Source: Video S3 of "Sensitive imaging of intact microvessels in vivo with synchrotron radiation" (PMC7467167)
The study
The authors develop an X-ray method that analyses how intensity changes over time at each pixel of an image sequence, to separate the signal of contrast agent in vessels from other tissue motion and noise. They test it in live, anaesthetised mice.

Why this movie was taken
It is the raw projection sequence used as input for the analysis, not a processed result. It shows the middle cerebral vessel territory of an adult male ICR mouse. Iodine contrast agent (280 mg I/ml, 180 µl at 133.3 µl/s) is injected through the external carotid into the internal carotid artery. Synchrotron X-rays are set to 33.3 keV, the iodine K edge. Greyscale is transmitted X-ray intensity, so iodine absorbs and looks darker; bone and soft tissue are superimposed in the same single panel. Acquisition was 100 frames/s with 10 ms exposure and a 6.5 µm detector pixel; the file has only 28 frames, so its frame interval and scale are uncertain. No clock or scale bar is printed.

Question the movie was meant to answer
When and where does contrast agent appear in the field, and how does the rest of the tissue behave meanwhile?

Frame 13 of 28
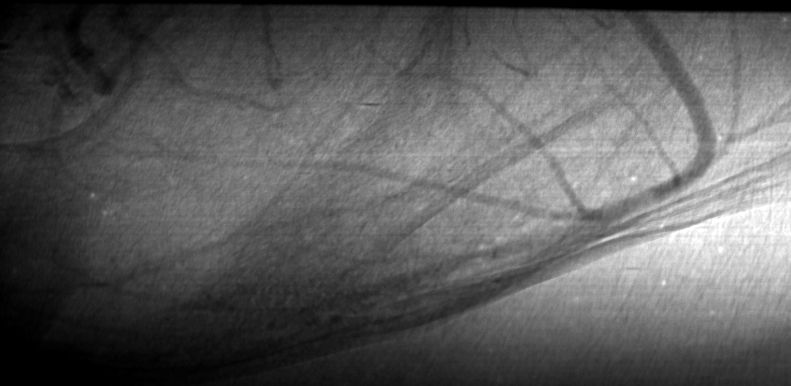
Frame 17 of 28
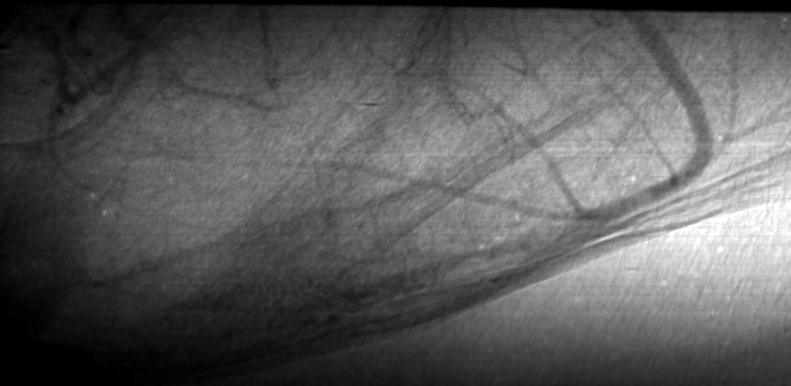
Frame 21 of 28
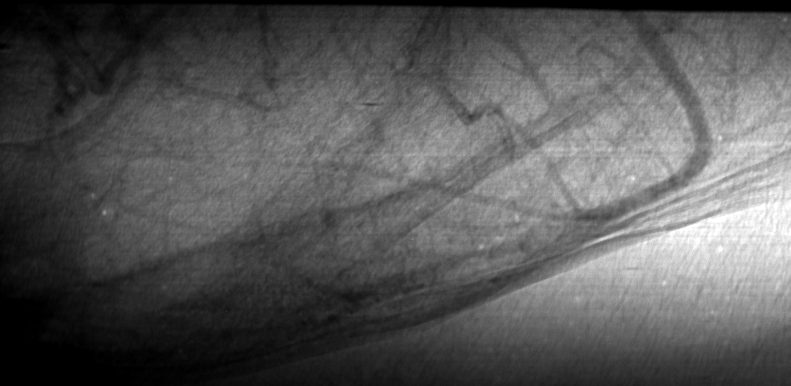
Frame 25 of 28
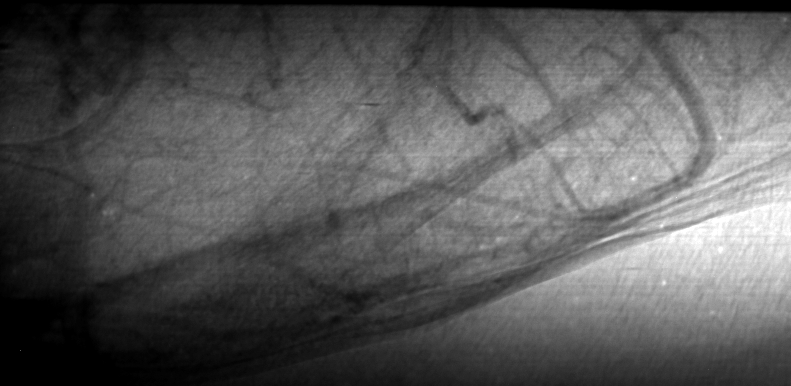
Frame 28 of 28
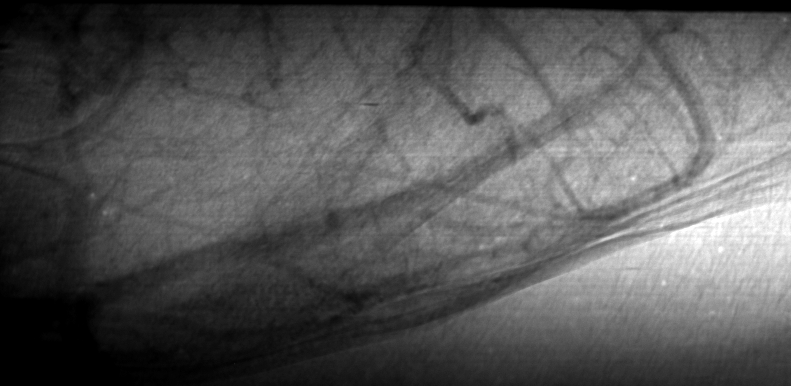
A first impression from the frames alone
Dilute pulses seem to reach the trunk and branches in an order that does not match simple forward travel. Seen, as tracked in the notes: the lower trunk pales at frames 19, 22, 25 and 28, the higher trunk at 20, 23 and 26, and the side branches at 21, 24 and 27. Filling at frames 3-5 showed the higher trunk to be upstream. Read directly, the lower trunk pales one frame before the higher trunk. Read with wrap-around, higher trunk then branches then lower trunk, the branches still precede part of their parent. Inference: coarse sampling of slugs moving more than one vessel length per frame could create this order. More interesting options are dilute blood entering at more than one point, brief flow reversal within each beat, or dilute blood in one lamina that is peeled off into branches before it fills the trunk.

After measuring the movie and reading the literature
Backward-looking contrast pulses are a slow-sampling illusion
In one mouse, pale pulses in a brain artery seem to reach the downstream part first, but the movie keeps only about one in 3.65 recorded frames, and the paper's own finer trace suggests the pulses repeat nearly twice as fast and so travel forward from trunk to branches.

The deciding test, a full-rate distance-time plot, cannot be run because the full sequence is not in the files. What follows rests on one mouse, one injection, and one finer trace published for one trunk point.

As iodine washes out of the mouse middle cerebral trunk, the vessel does not fade smoothly. Pale pulses recur, and their order looks wrong. After correcting whole-field jumps and measuring contrast against the flanks, the reader's frames hold: lower trunk 19, 22, 25 and 28 (4 of 4), upper trunk 20, 23 and 26 (3 of 3), branch A root 21, 24 and 27 (3 of 3), branch B root clear in 2 of 3. None of 2,000 frame shuffles matched the fit, and the well-filled early window lacks it.

The best explanation is sampling. The paper states 100 frames/s, and Fig. 1 plots about 160 acquired frames at a point on this trunk and at moving tissue. Matching these to the movie shows one movie frame per 3.65 acquired frames. In the finer trace, late pale pulses recur every 5.5 acquired frames. Within the movie's own span that period is also preferred, and its timing matches the movie to within 0.03 cycle, whereas an unaliased 11-frame cycle misses by 0.24. Such a pulse advances two thirds of a cycle per movie frame, so it appears as a three-frame cycle running backwards: the wagon-wheel effect.

With the finer period restored, delay rises from near zero in the upper trunk to about 0.4 cycle in the lower trunk, 0.65 at both branch roots, and about one cycle farther out; 11 of 14 steps go forward. The implied speed, roughly 110 mm/s if the stated frame rate and scale bar hold, agrees with the first filling front (inference).

Several results count against this. Without regressing out motion the 5.5-frame period is weak. Late movie contrast and the finer trace correlate only 0.40. Three of the five clearest pulses fall after the movie ends. The delay is flat at both ends of the trunk.

The reader's cautious inference, coarse sampling, is therefore supported; reversal, a second inlet and skimming are unnecessary but not absolutely excluded. The pulse source is untested. At 100 frames/s the rhythm is 18 Hz, too fast for an anaesthetised mouse heart (established knowledge); injector ripple or a mis-stated frame rate are candidates. Video S1 shows no clear equivalent.

The paper plots these pulses without discussing them. Contrast pulses that travel along arteries already serve to measure velocity, with a recognised minimum frame rate. What remains is a caution for reading decimated movies.

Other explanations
- Flow reversal within each beat (~3%). For: the unaliased reading (period 10.95) puts the lower trunk ahead. Against: Fig. 1(b) favours 5.5 over 11, and the 10.95 timing misses by 0.24 cycle.
- Dilute blood entering at more than one point (~2%). No second inlet seen; one forward lag covers trunk and both branch roots.
- Dilute lamina skimmed into branches (~3%). Against: branch roots lag the lower trunk by ~0.25 cycle. Not excluded as a small extra effect; cross-vessel profiles were not tested.
- Tissue motion or display artefact (~2%). Field jumps recur every ~5.4 movie frames, not 3, and contrast was measured after registration.
- Pulse source (untested). At the stated 100 frames/s, 5.5 frames is 55 ms or 18 Hz, faster than an anaesthetised mouse heart should beat. Pump ripple, a cardiac harmonic, or an actual rate below 100 frames/s are all possible.

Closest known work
- PMC7790988 (nearest; opened at passages): pulsatile arterial flow during injection makes contrast oscillate, and the time shift along a vessel gives velocity; a minimum frame rate is needed at higher velocities. Same: travelling contrast pulses and a sampling limit. Differs: swine and phantom, 30 frames/s in vivo; no apparent reversal in the passages read. Left as new: only this worked case of reversal in a decimated mouse movie.
- PMC7467167 (source, opened): same data; plots the pulses at one artery point; no travel order.
- PMC7329977 (opened at passages): contrast pulse strength falls at higher injection rates in pig liver arteries; no direction problem in the passages read.
- PMC5673661 (opened at passages): synchrotron angiography of rats, same pump model, 30 Hz; fits bolus velocity, not pulses.

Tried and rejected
- Whole-field jumps as the cause: rejected; period ~5.4 movie frames, and contrast was measured after registration.
- Noise: rejected by frame shuffling and the quiet early window.
- Unaliased 11-frame cycle: R2 0.03-0.06 within the movie span and 0.24 cycle out of time. The raw late spectrum did show a broad secondary hump near 10.5, and R2 was 0.15 near 11 over frames 124-160, so a weak subharmonic is not excluded.
- Sensitivity to step and period: lags stable.
- Repeat in Video S1: no clear cycle.
- Literature searches on pump ripple, aliasing and mouse velocity gave no direct match.

